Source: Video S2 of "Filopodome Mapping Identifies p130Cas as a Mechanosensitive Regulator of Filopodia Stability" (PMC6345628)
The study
The authors map where adhesion-linked proteins sit within filopodia, thin actin-rich protrusions that probe the extracellular matrix, using human U2OS osteosarcoma cells in which myosin-X (MYO10) is expressed to induce filopodia and mark their tips. They combine this with live imaging.

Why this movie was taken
To follow the focal adhesion protein paxillin in living cells and relate it to filopodia dynamics. A U2OS cell plated on fibronectin for 2 h expresses fluorescent paxillin (PXN, green; called PXN-GFP in the video caption, PXN-mEmerald in the figure legend), MYO10-mScarlet (red) and Lifeact-mTurquoise2 (F-actin, blue). No other treatment is stated. Airyscan confocal, one picture every 30 s; the printed clock (h:min:s) runs from 00:01:00 to 01:36:30. Left: whole-cell merge, scale bar 20 µm. Right: the white-square region magnified, as merge (top left), PXN (top right), F-actin (bottom left) and MYO10 (bottom right), single channels in grey.

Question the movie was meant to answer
Where and when is paxillin seen in filopodia, and how does this relate to the behaviour of the filopodia and the cell edge over time?

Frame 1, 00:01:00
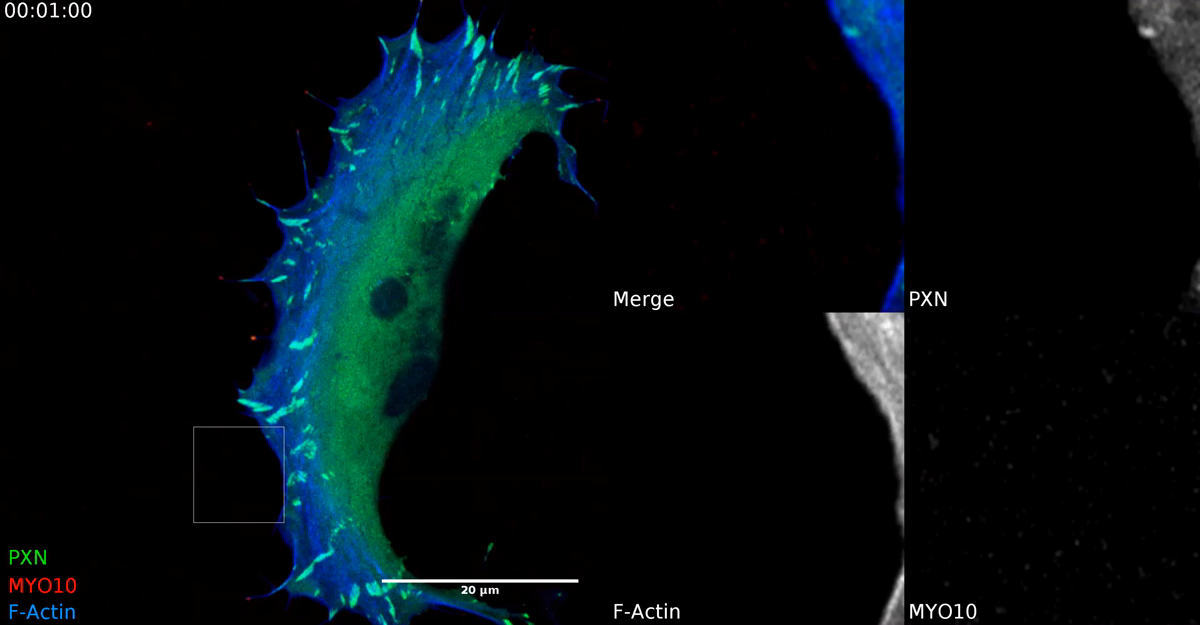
This U2OS cell grips fibronectin through integrins, and paxillin is an adaptor recruited to their cytoplasmic side, where it helps assemble signalling and actin-linking proteins. From other work, MYO10 walks along the parallel actin bundles of filopodia and collects at their tips, where in U2OS cells it helps activate integrins rather than carrying them there (PMC8456781). Tip adhesions can then hold a filopodium to the matrix, and some may mature into focal adhesions if the cell edge advances over them. The movie tests when paxillin joins that sequence.

The cell is already well spread and looks polarised: a broad, actin-rich margin runs along its convex side, while the opposite side is concave and nearly free of adhesions. That shape suggests a leading edge on the convex side, though one frame cannot show movement. Paxillin is concentrated in elongated focal adhesions behind this margin, many in line with actin fibres, which suggests they bear contractile load; the rest is a diffuse cytoplasmic pool. Short actin-filled filopodia project from the margin, several with MYO10 at the tip.

The magnified stretch is quiet: its edge bows smoothly inward, probably under tension between flanking adhesions, with no filopodia and only background specks in the MYO10 channel. Whatever filopodia appear here later will therefore be new.

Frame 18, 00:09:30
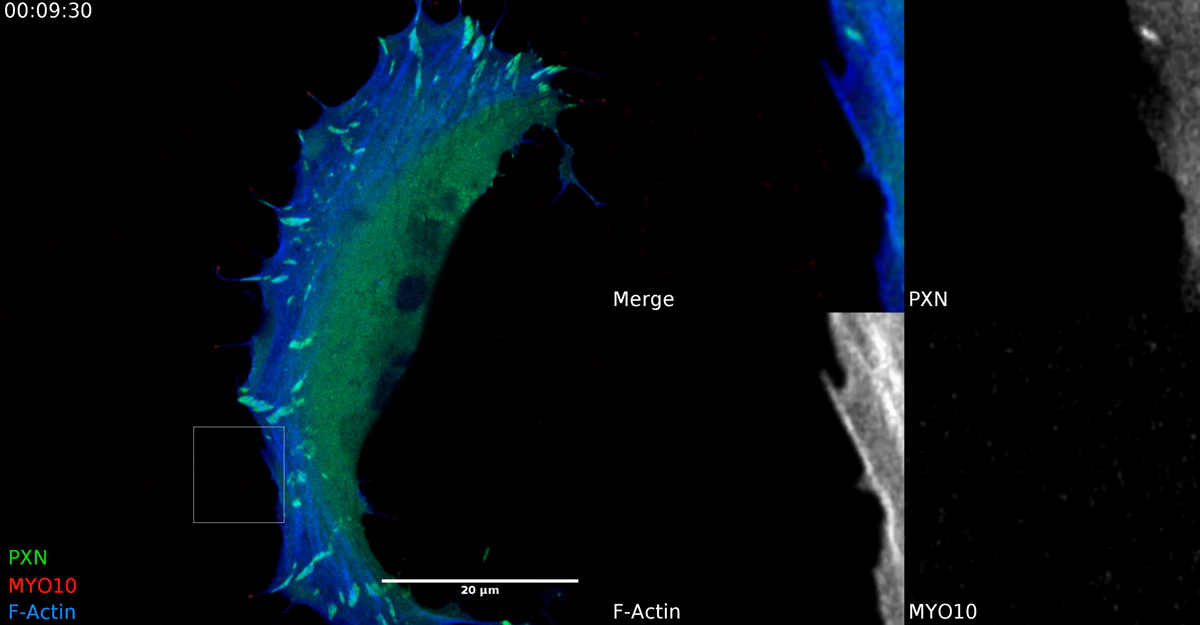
The quiet stretch has begun to protrude: the inward bow fills in as a thin actin-rich sheet, most likely driven by Arp2/3-type branched actin assembly, and then the sheet draws out into a pointed projection with a bright actin bundle along its margin. From 00:07:00 to 00:09:30 that point travels almost 6 µm along the edge, a little over 2 µm per minute, and ends lying nearly flat against it. It is found further along in every successive frame, so the bundle sweeps sideways rather than collapsing while another forms.

The projection has no clear MYO10 spot at its tip, and paxillin enters it only as the diffuse cytoplasmic pool, so it looks more like a ruffle or microspike than a MYO10 filopodium. Without visible adhesion it may be poorly anchored, which would fit its mobility.

Elsewhere, many large paxillin adhesions keep their places while filopodia come and go along the convex margin. Part of the concave edge has moved toward that margin, supporting the polarity suggested earlier.

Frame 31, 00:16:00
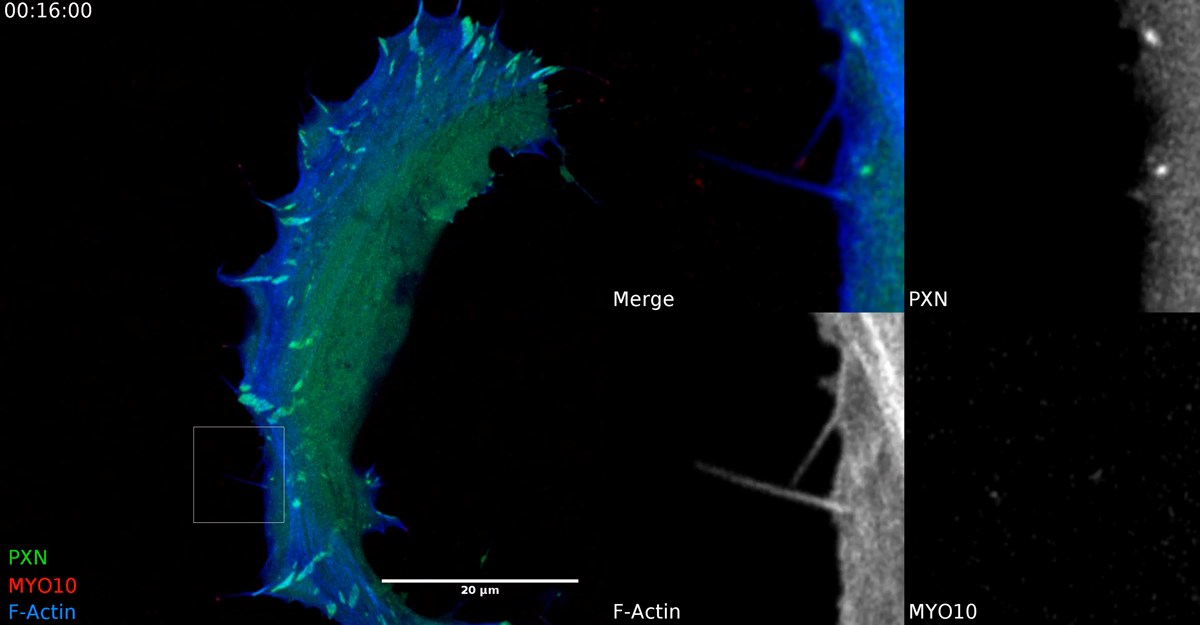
The stretch now makes its first clear MYO10 filopodia, and the edge gains a foothold beside them. The old projection collapses by about 00:10:30, but a small point below it stays put and gathers a faint paxillin spot. A new sheet then advances past that spot, which brightens without moving. This fits a nascent adhesion held by fibronectin-bound integrins, growing as the edge passes over it.

By 00:14:00 two thin actin bundles emerge from the refreshed margin. The lower one lengthens at roughly 1 µm per minute, consistent with actin assembly at its tip. MYO10 sits near both tips; its slight offset from the actin may reflect filopodium movement between channel exposures. Neither shaft nor tip shows a paxillin spot, so here extension precedes detectable paxillin recruitment. The new adhesion lies behind the lower filopodium's base and was seeded before that filopodium appeared, so it did not come from its tip.

Small actin-rich protrusions also sprout on the concave side, so polarity is not absolute.

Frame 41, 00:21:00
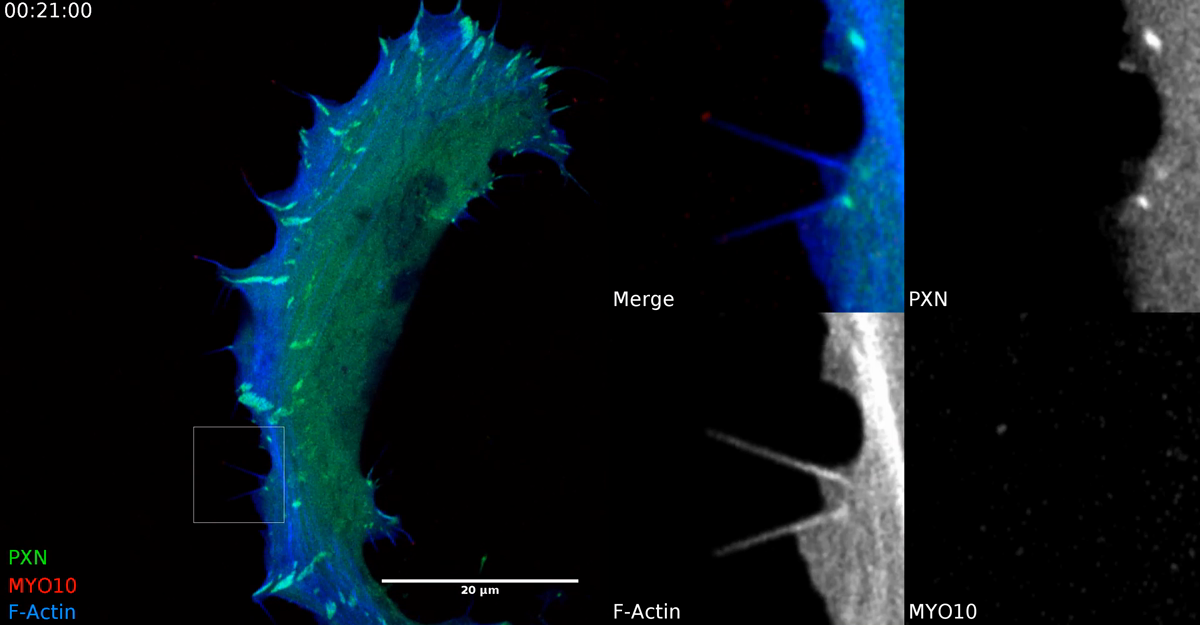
The two filopodia sweep sideways and cross while paxillin shifts between footholds behind them. The filopodium that started higher on the edge swings down across its longer neighbour by 00:17:30. The bases then draw together at a pointed sheet and separate, apparently in swapped order. Sliding actin roots, perhaps carried by cortical flow, could explain this, though identities are uncertain through the crossing. The longer filopodium stays near 5 µm and keeps MYO10 at its tip, so pivoting needs little net growth.

The first foothold weakens instead of maturing: its paxillin breaks into two dimmer patches by 00:20:00 but remains above the cytoplasmic level. A second spot, about 1 µm away at the lower filopodium's base, brightens in place, mostly after 00:19:30, and the edge just below it advances as a sheet. The margin above retracts into a concave bay between this adhesion and the persistent one higher up, as expected for a contractile edge pinned at two points. Paxillin remains undetectable in both shafts and tips, so recruitment here marks the base.

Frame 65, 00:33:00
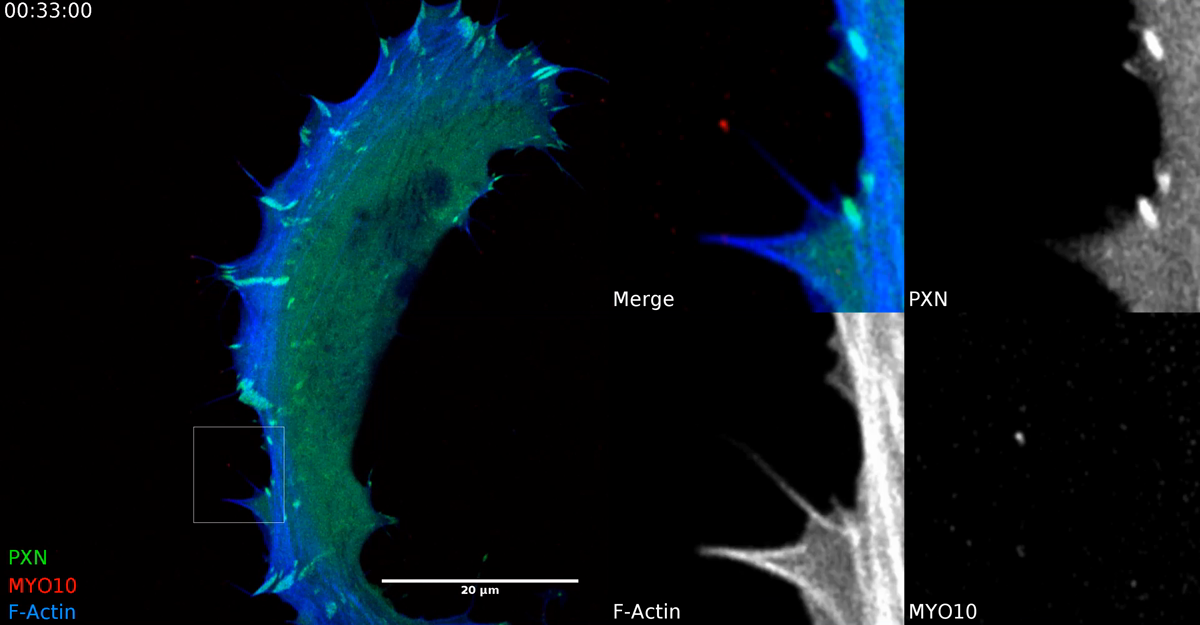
The upper filopodium now behaves as though its tip is anchored: after drifting about 0.5 µm inward by 00:24:00 its MYO10-marked tip stays put, while its base slides roughly 1.5 µm down the edge, so the shaft pivots about its far end. Tip-bound integrins may hold it, yet no lasting paxillin spot appears there.

Faint, short-lived paxillin does enter both filopodia. A weak spot in the upper shaft moves about 0.7 µm inward between 00:21:30 and 00:23:30 and disappears, as retrograde actin flow would carry it. Another sits beside the lower filopodium's MYO10 tip at 00:24:00 and 00:26:00, then lies in its shaft near the edge, where it pauses from 00:28:30 to 00:30:30 and is lost.

Most paxillin builds up at the base. The second foothold grows into a bright, elongated adhesion by about 00:29:00, and just above it the first foothold regains paxillin, while the edge beyond draws back against thick actin bundles. This fits maturation under contractile load.

The lower filopodium shortens until 00:31:30, then by 00:33:00 a pointed sheet with bundled margins surges out along its path, containing only diffuse paxillin. The filopodium may have guided it, though renewed branched-actin assembly could be independent. Several adhesions deeper in the cell fade.

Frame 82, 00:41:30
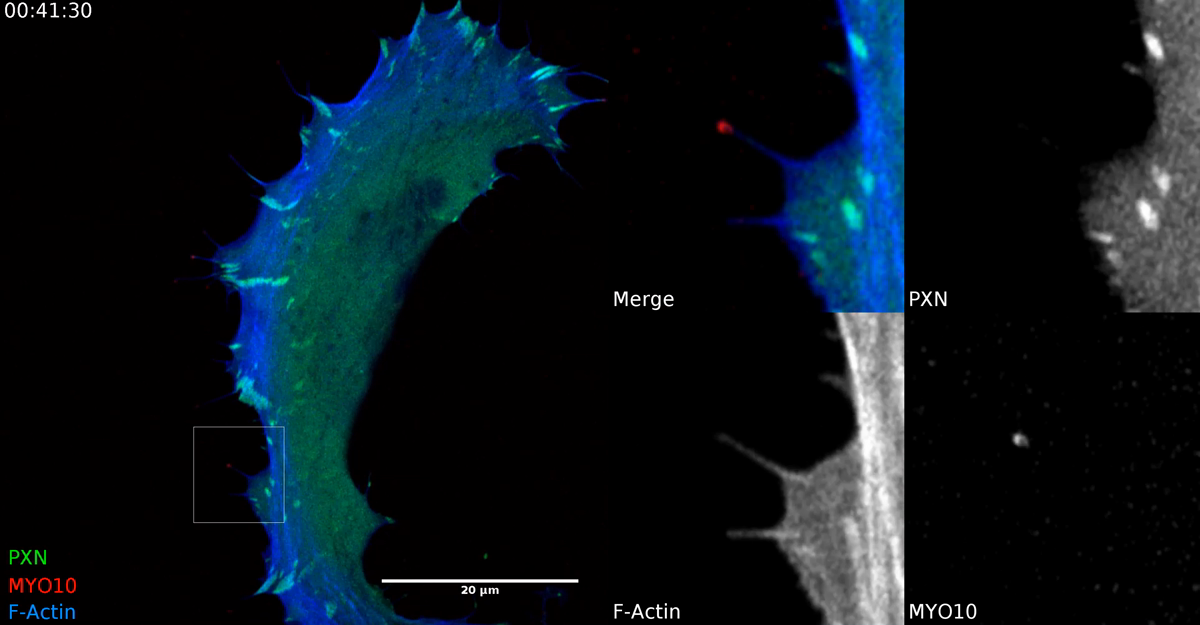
The edge now advances around the upper filopodium while its tip stays put. The pointed sheet below loses its web by 00:34:30, but its actin bundle survives and swings up toward the upper filopodium. At 00:36:00 the two cross, each with MYO10 at its own tip, and by 00:37:00 they look merged into one shaft. MYO10 at the fixed tip is afterwards about 60% brighter, perhaps partly supplied by the second bundle.

Paxillin gathers in the stub the bundle left, within about 0.2 µm of where the lower filopodium's faint spot had paused. By 00:36:00 it is a distinct adhesion; it then elongates in place as the sheet broadens and passes it, with smaller spots forming nearby, which fits matrix-fixed nascent adhesions under new lamellipodium. The site may have been primed by that filopodium, though its paxillin was undetectable for several minutes in between.

The upper filopodium's exposed shaft drops from roughly 4 to 2.5 µm, largely because the sheet climbs its base. Faint paxillin flickers at its tip from 00:36:00, most clearly at 00:37:30, and 0.5–1 µm behind the tip by 00:41:30, about a tenth as bright as the edge adhesions. A new actin spike leaves the edge close to the new adhesion without detectable MYO10.

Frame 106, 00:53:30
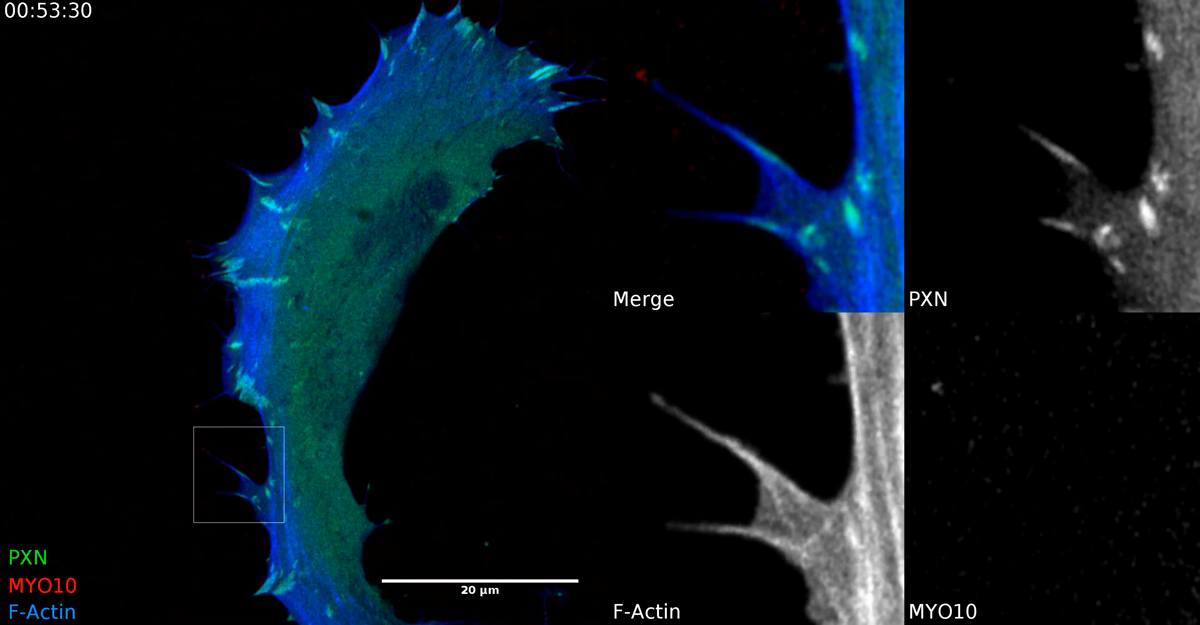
Paxillin now builds up in filopodial shafts. From 00:41:30 to 00:45:30 the sheet withdraws about 1 µm or more while the upper filopodium's MYO10 tip holds, leaving a longer shaft bare. The faint paxillin behind that tip strengthens several-fold into a streak, mostly after 00:44:00. Pull from the retreating edge may promote this growth, but weak paxillin was already there.

By 00:47:30 the filopodium has grown past its long-held tip position and kinks at that site, as expected if it is gripped there and its outer part swings freely. The outer part shortens back by 00:49:00, when MYO10 again marks the old position, and by 00:53:30 it has regrown to about 3 µm beyond. In other cells, MYO10 filopodia also extend again in a new direction from adhesion proteins at a paused tip (PMC5651867). The streak meanwhile strengthens and reaches outward close to that site, supporting the anchored-tip reading.

The lower spike gains a weak MYO10 tip by 00:45:30, then its own shaft paxillin by 00:47:30. A sheet spreads between the filopodia almost to the upper tip site by 00:52:00 and then withdraws about 1 µm, leaving a web between two paxillin-lined shafts, which probably support it.

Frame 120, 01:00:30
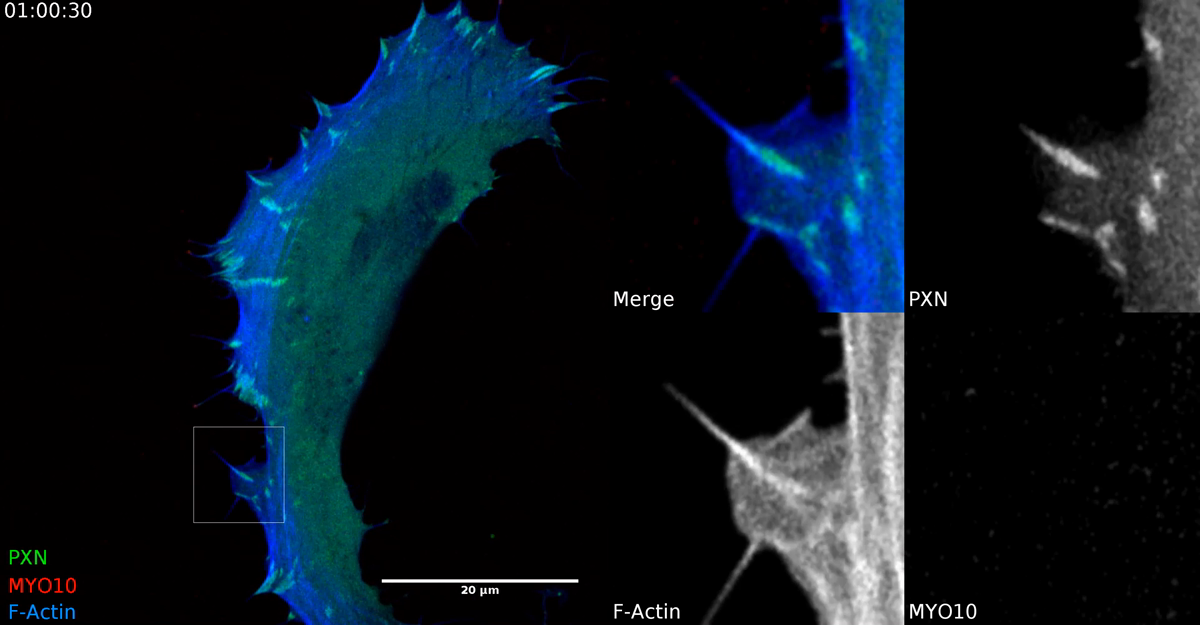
The filopodial shaft adhesions now act as fixed footholds that the cell edge fills in around. Both paxillin streaks keep their outer ends in place for 7 min, while the upper one strengthens and lengthens inward by roughly 0.5 µm and the lower becomes nearly continuous with the adhesion at its base. The actin-rich sheet spreads between the shafts, then into the bay above, and by 01:00:30 encloses most of both streaks. Fibroblast shaft adhesions also elongate rearward and are then overrun by the advancing sheet (PMC4167701). This is the clearest support here for filopodial adhesions becoming focal adhesions under an advancing edge, starting mainly from the shaft.

Beyond each streak, the actin stays mobile. The upper filopodium's outer part hooks and swings upward, with clear MYO10 at its tip at 00:56:00–00:56:30. It curls back over the bay at 00:58:30, is lost by 00:59:00 and regrows outward from the streak's outer end by 01:00:30. The lower one's outer part swings up toward its neighbour by 00:55:00 and is lost by 00:56:00. From 00:58:30 a new filopodium grows about 2.5 µm from the same site in a different direction, without detectable paxillin or clear tip MYO10. The surviving adhesions may locally favour new actin-bundle assembly.

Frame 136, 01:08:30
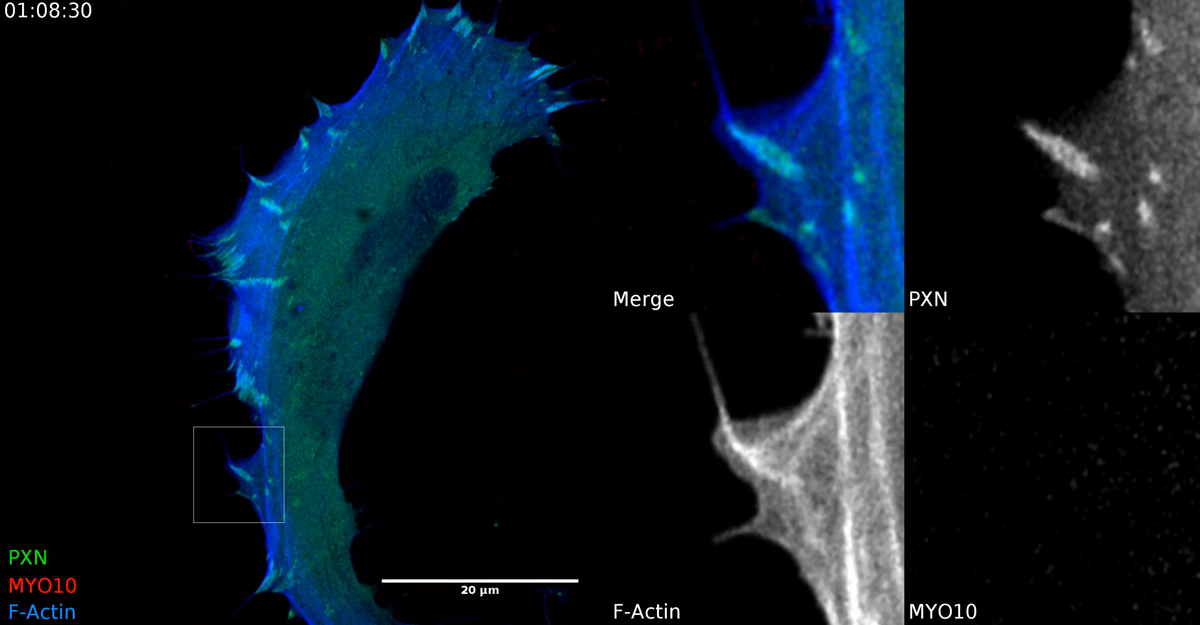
The upper shaft adhesion now works as a focal adhesion: its filopodial actin comes and goes while the adhesion persists and the cell edge hangs from it. The paxillin streak roughly doubles in width, and its bright part fills outward by about half a micrometre toward the old tip site, reaching nearly 3 µm long, while its inner end stays fixed. By 01:08:30 thin sheet encloses virtually all of it, and actin bundles run inward from it and along the bay above, probably carrying tension. Fibroblast shaft adhesions similarly widen once the sheet pauses at their outer end (PMC4167701).

The outer filopodium first lengthens to about 4 µm by 01:02:00, with only weak MYO10 at its tip, and shortens by 01:03:00. It arcs back over the bay for 4–5 µm by 01:04:30, is lost by 01:06:30, regrows outward from 01:07:00 and swings upward by 01:08:30. Each version leaves the streak's outer end, so this site probably keeps a reusable actin root, although swinging out of focus could explain some losses.

Between the two adhesions the sheet draws back about 0.8 µm into a concave arc. The lower streak dims along its length, leaving paxillin mainly at its outer end and base, so maturation is uneven.

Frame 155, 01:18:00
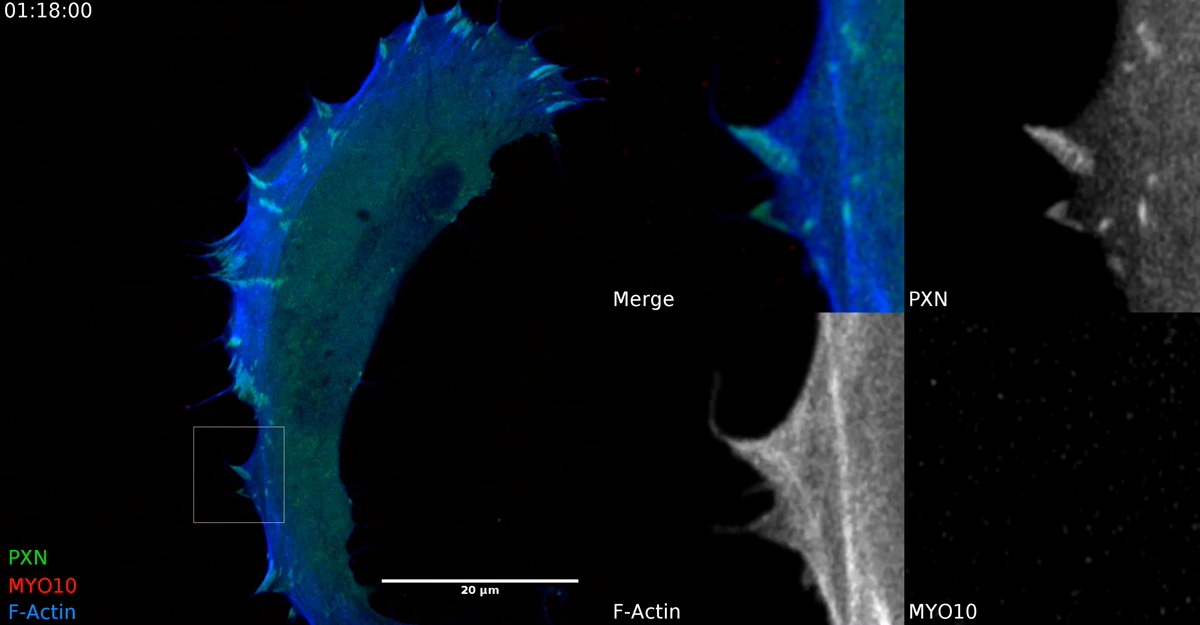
The paired adhesions now hold their ground while the sheet between and above them withdraws, so the shaft-derived upper adhesion outlasts the protrusion that enclosed it. Above it, the thin actin sheet pulls back roughly 0.6 µm, mostly by 01:10:00, and the gap between the two adhesions deepens by about 0.5 µm, leaving each at the end of a pointed projection. The upper paxillin streak persists but shortens by about 0.4 µm, more from its inner than its outer end, so it trims slowly as the sheet leaves. The actin bundles running inward from it become less distinct, so its persistence may not depend on a prominent bundle. The lower adhesion keeps its place as its paxillin spreads into a small wedge at the projection's end.

The upper filopodium folds back over the bay and is lost by 01:10:00, while a new one leaves the same site outward from 01:09:30, reaches about 3 µm by 01:11:30, swings upward by 01:15:00 and is shorter and curved by 01:18:00. It always leaves the streak's outer end, supporting the idea of a reusable actin root. A short, thin actin spike also appears between the adhesions; neither it nor the filopodium shows paxillin or clear tip MYO10.

